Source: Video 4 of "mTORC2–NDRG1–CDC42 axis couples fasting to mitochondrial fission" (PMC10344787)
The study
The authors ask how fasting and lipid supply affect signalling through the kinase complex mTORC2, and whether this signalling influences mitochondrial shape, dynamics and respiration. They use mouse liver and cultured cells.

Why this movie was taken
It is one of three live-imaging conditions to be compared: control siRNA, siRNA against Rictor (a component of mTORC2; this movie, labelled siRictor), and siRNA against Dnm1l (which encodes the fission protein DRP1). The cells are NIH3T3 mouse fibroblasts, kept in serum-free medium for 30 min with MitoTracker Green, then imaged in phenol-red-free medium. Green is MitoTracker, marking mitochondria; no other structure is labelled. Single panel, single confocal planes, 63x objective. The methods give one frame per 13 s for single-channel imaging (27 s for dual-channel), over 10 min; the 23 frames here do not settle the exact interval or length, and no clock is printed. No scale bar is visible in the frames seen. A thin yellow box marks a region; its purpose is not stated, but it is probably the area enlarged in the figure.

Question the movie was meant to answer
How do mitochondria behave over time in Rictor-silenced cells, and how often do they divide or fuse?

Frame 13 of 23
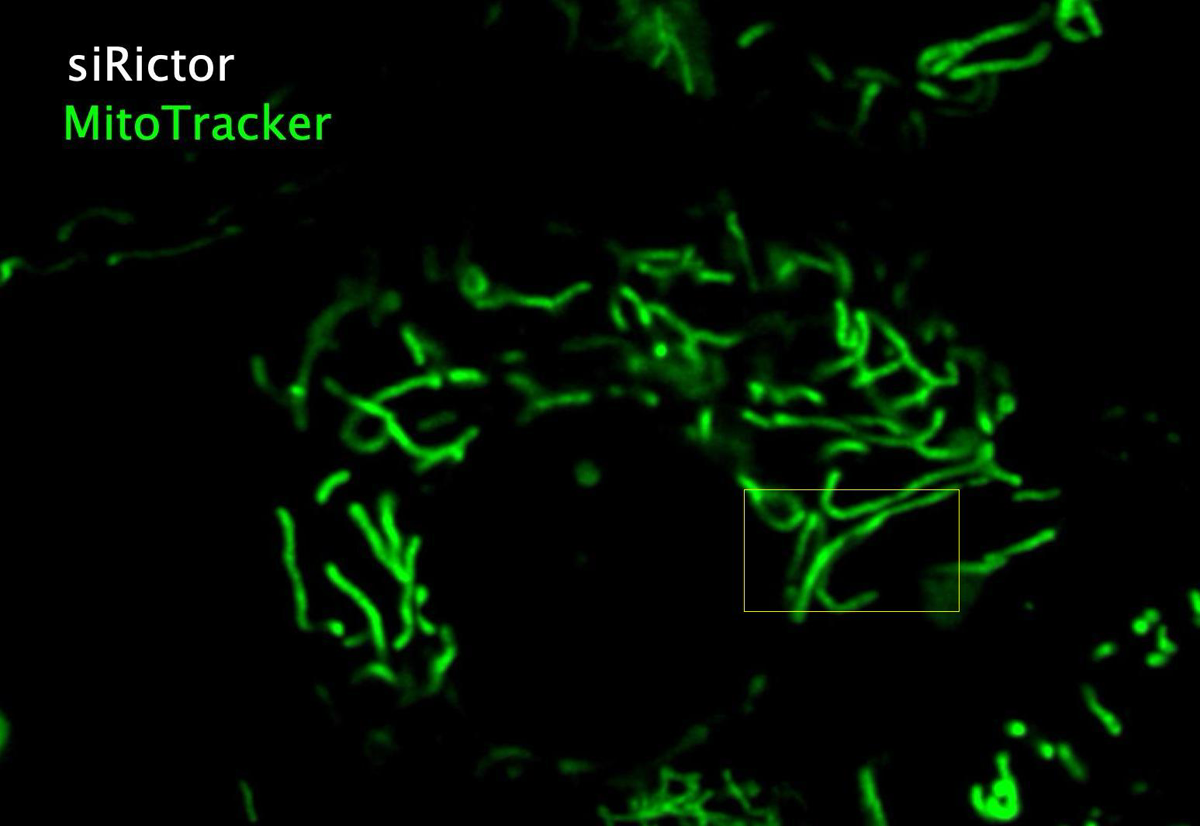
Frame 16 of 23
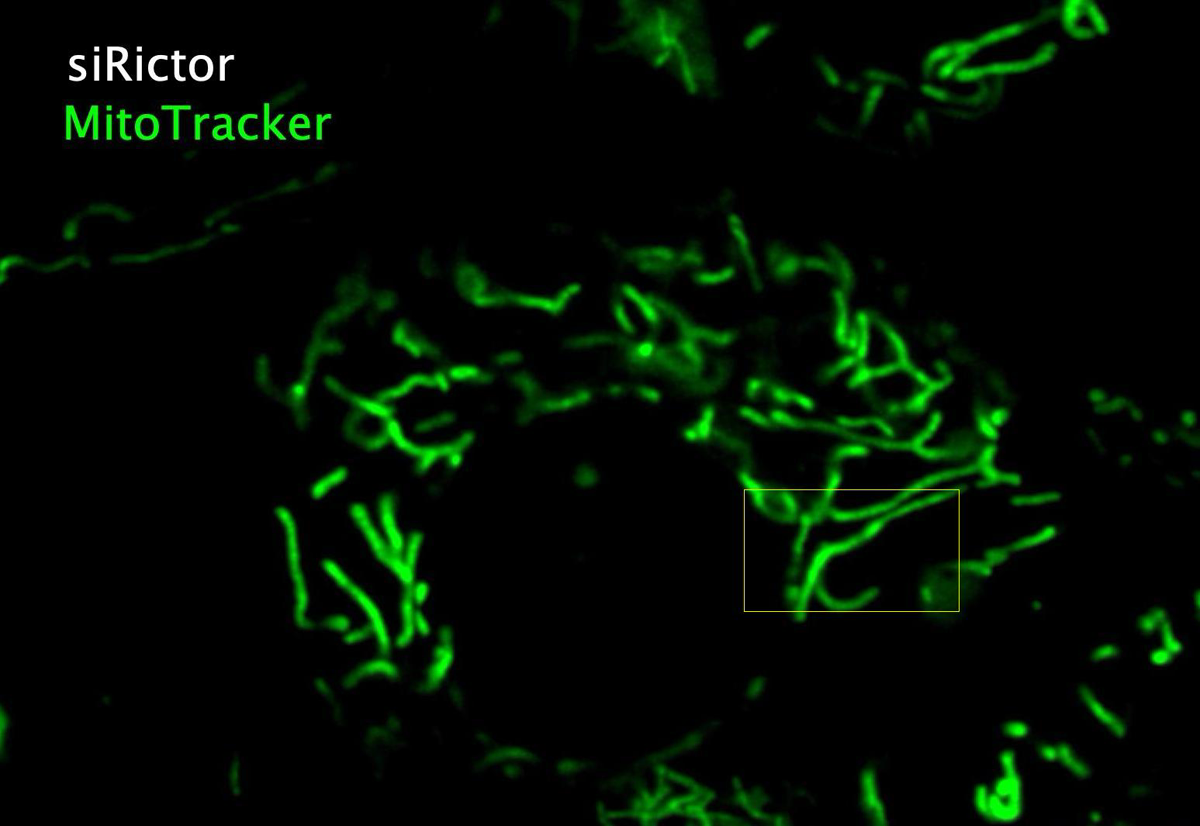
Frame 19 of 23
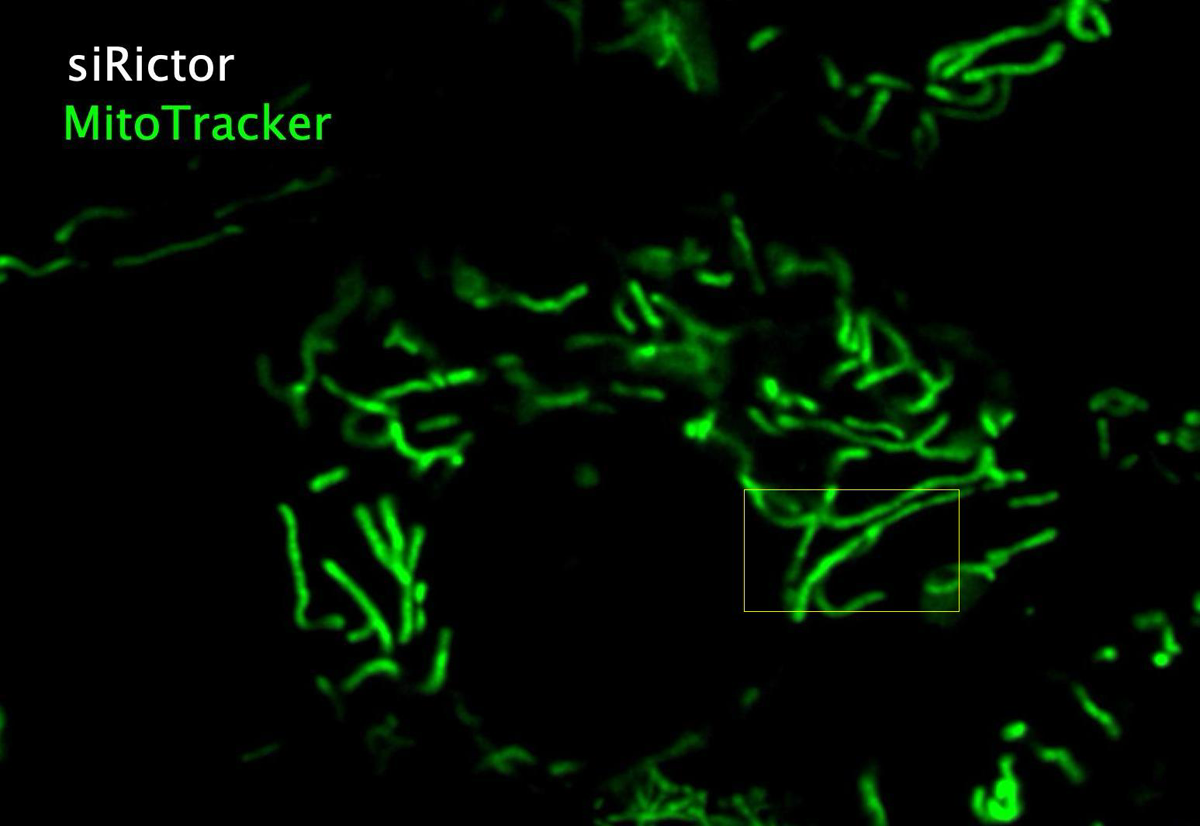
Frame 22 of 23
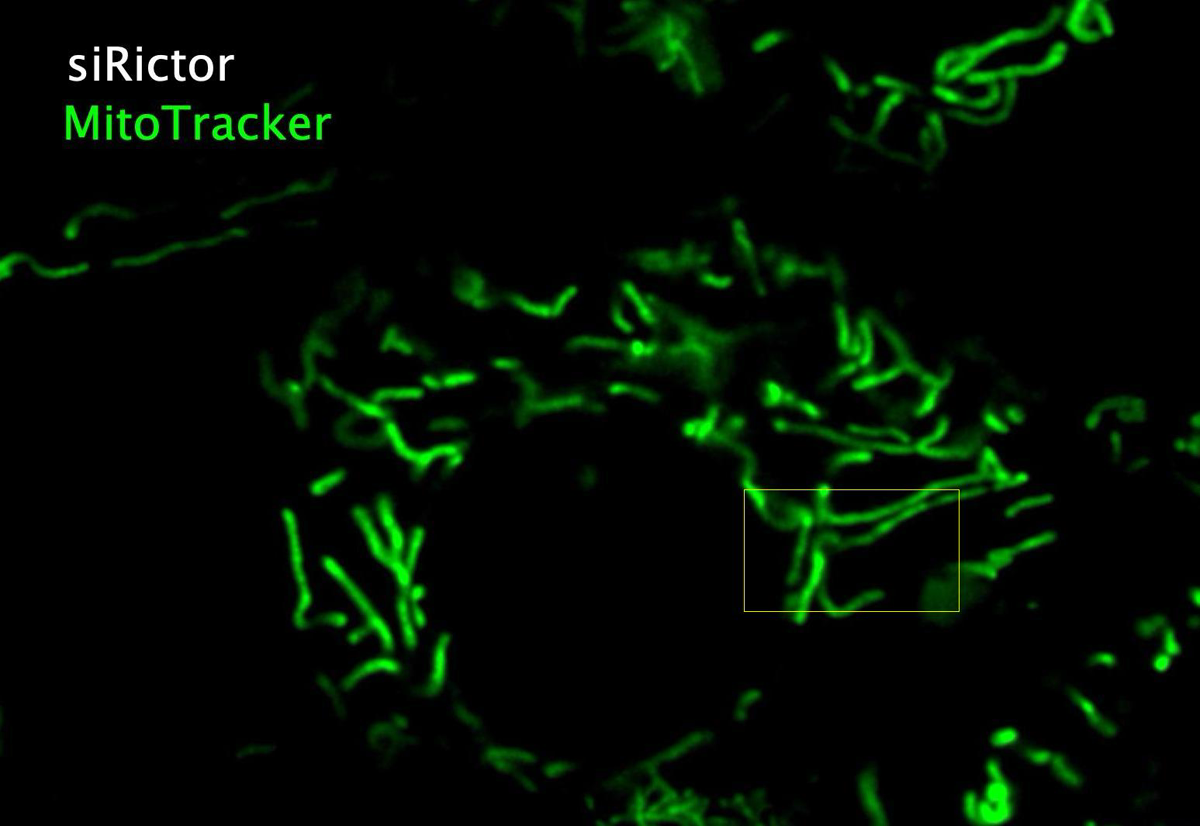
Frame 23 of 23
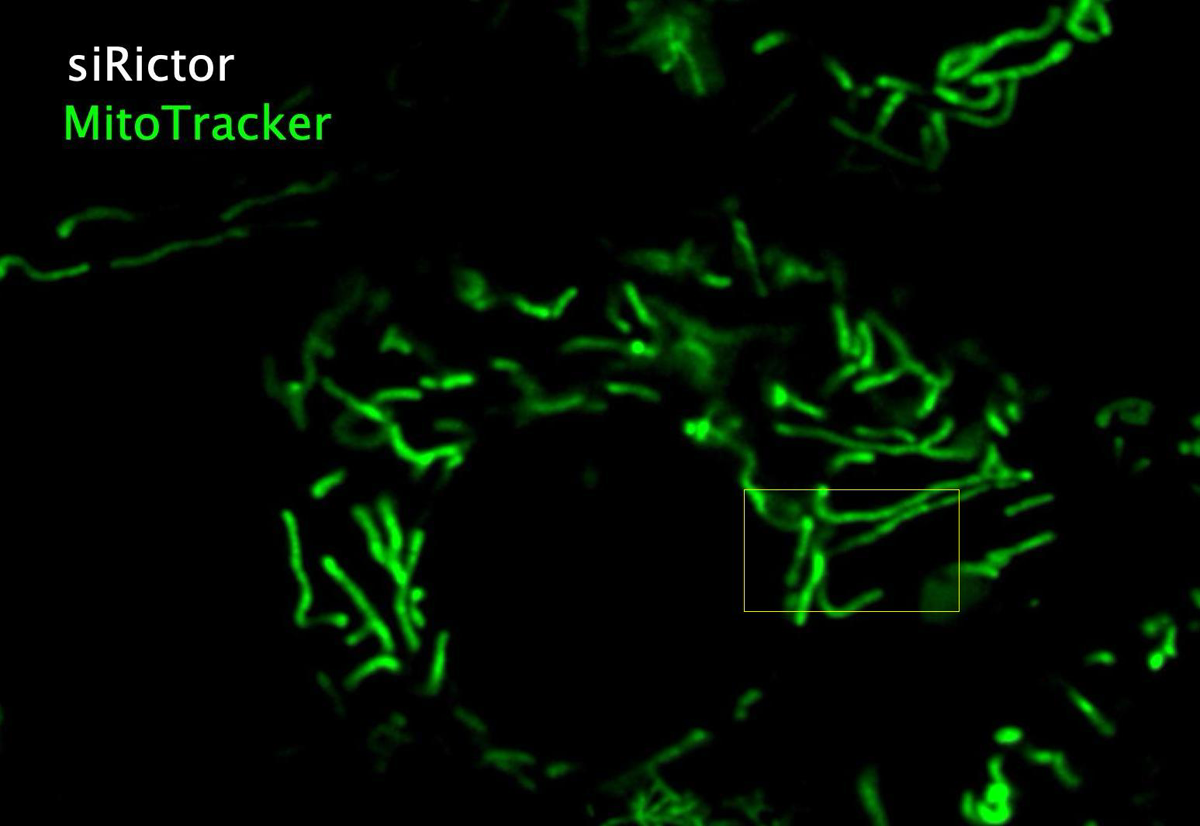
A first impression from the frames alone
The hook and short mitochondrion may part at a different place from where they joined, leaving the short one with an added limb. Seen: at frame 13 the hook's free arm rises clearly above the box and the short mitochondrion is a nearly horizontal arched rod. At frames 15-19 they are linked. At frames 20-23 the hook ends near the box edge, although its bend sits at about the same level, and the short mitochondrion has a downward limb pointing at the hook, like a hockey stick. Inference: transient fusion followed by division at a new site would hand a segment of tubule from one mitochondrion to the other, which simple tip docking would not do. The notes treated this as a reversible contact and did not compare the shapes before and after. Against it, the neck stayed dim, and the short mitochondrion could have bent or tilted into the plane.

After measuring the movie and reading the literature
Touching mitochondria part without swapping a detectable piece
In the one event examined, two mitochondria in a Rictor-silenced cell touch and part, and the apparent handover of a piece is better explained by bending, drift and tilt, because the supposed receiver gets no longer overall.

Not tested, and needed: length in 3D, exchange of contents, and repetition. The movie is one plane and one dye, and contacts were not counted elsewhere. What follows is one event in one cell.

Mitochondria often touch, fuse briefly and part. If two fused and divided at a different place, a piece of one would end up on the other. The first reader suspected this for a hook-shaped tubule and a short mitochondrion above it.

Part of the description holds. A dim bridge appears at frames 15-18 and fades by 20-23, reaching 68 grey levels against about 250 in the hook's end bulb. The hook arm is shorter afterwards, 31 against 38 px, about 0.2 um by my scale estimate. The limb of the short mitochondrion does become more prominent: its signal rises from 9.7 to 18.8 thousand, falling back to about 14 in the last two frames.

The inference does not hold. The limb is there, dim, before contact, and the body drifts down about 12 px. From end to end the short mitochondrion is 40 px at frames 10-14, 38 at 13-14 and 38 at 19-23, and total signal is 74, 70 and 72 thousand. As the limb gains, the part above the bend loses about as much, so signal moved round the bend. The method would have seen a transfer: a painted dim piece of nominal 3 px raised length by 7 px, and one of 7 px by 11 px.

Some measurements lean the other way. Total signal is 2.6 thousand above the last two frames before contact. The dim point lies 14.6 px from the hook's bulb after parting against 18.0 px during contact; it was 14.4 px before contact, so this reads as a return more than a new cut. A piece below about 3 px, or out of plane, cannot be excluded.

The best account is reversible contact of two tips, one shortening in projection, the other bending and tilting. Whether membranes fused is undecided, and nothing here bears on Rictor.

Fig. 3d shows the hook beside the marked fission without comment; the short mitochondrion is outside the panels. Extended Data Figs 5 and 8 do not show this event. The text passages give fission and fusion rates only. Fusion followed by fission is already described in mouse fibroblasts, and false connections by overlay are known. The control and Dnm1l movies were viewed by eye only. Interest is low.

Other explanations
(a) Fusion then division at a new site, handing a piece of hook over: about 6%. For: hook shortens; limb signal rises; dim point 3 px nearer the bulb than during contact. Against: total length unchanged, limb predates contact, dim-point distance same as before contact (14.4 and 14.6 px), limb signal falls back at 22-23.
(b) Kiss-and-run that parts where it joined: about 25%, within the best explanation. For: bridge at 15-18. Against: dim neck; no content marker.
(c) Focus change with overlap in projection and no contact: about 20%, within the best explanation. For: the limb is dim and changes brightness. Against: the hook's bulb stays bright and moves steadily (y 481 to 493).
(d) Measurement or display artefact (box line, compression, path cut point): about 10%, for the sizes of the changes only.

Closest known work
Nearest opened: PMC3359327 (passages): fusion followed by fission, which it equates with kiss-and-run, common in HeLa cells and mouse embryonic fibroblasts. Same: brief joining and parting in mouse fibroblasts. Differs: segmentation and photoactivation; the passages read do not score whether the break site moves. Nothing is left as new, since the moved break site is not supported here. PMC3486901 (opened, passages): tip-to-tip and tip-to-side events dominate, and overlay of organelles in confocal slices gives false connections. PMC10052876 (opened, abstract passage only) and PMC9725753 (not opened, abstract): fission and fusion machinery at shared sites. PMC3981180 (not opened, abstract): pH flashes pass between contiguous mitochondria without matrix protein exchange. PMC2776100 (id from memory) could not be opened.

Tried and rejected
Watershed masks leaked into the upper tubule in many frames; their lengths were replaced by guided centrelines. An arc measured from the brightest body point was dropped because that point moves. Hook-window intensity falls from about 75-87 to 50-54 thousand, but its upper limit follows the gap, so it is not independent proof of loss. The earlier statement that bulb-to-dim-point distance is constant was too strong: it is 18.6, 14.4, 18.0, 14.6 px for frames 2-9, 10-14, 15-18, 19-23. Frame mean falls only from 12.9 to 12.5 between frames 13 and 23; no duplicated frames. Local shift between frame 13 and later frames is up to 7 px, so image positions alone mislead. A first script failed on an import.

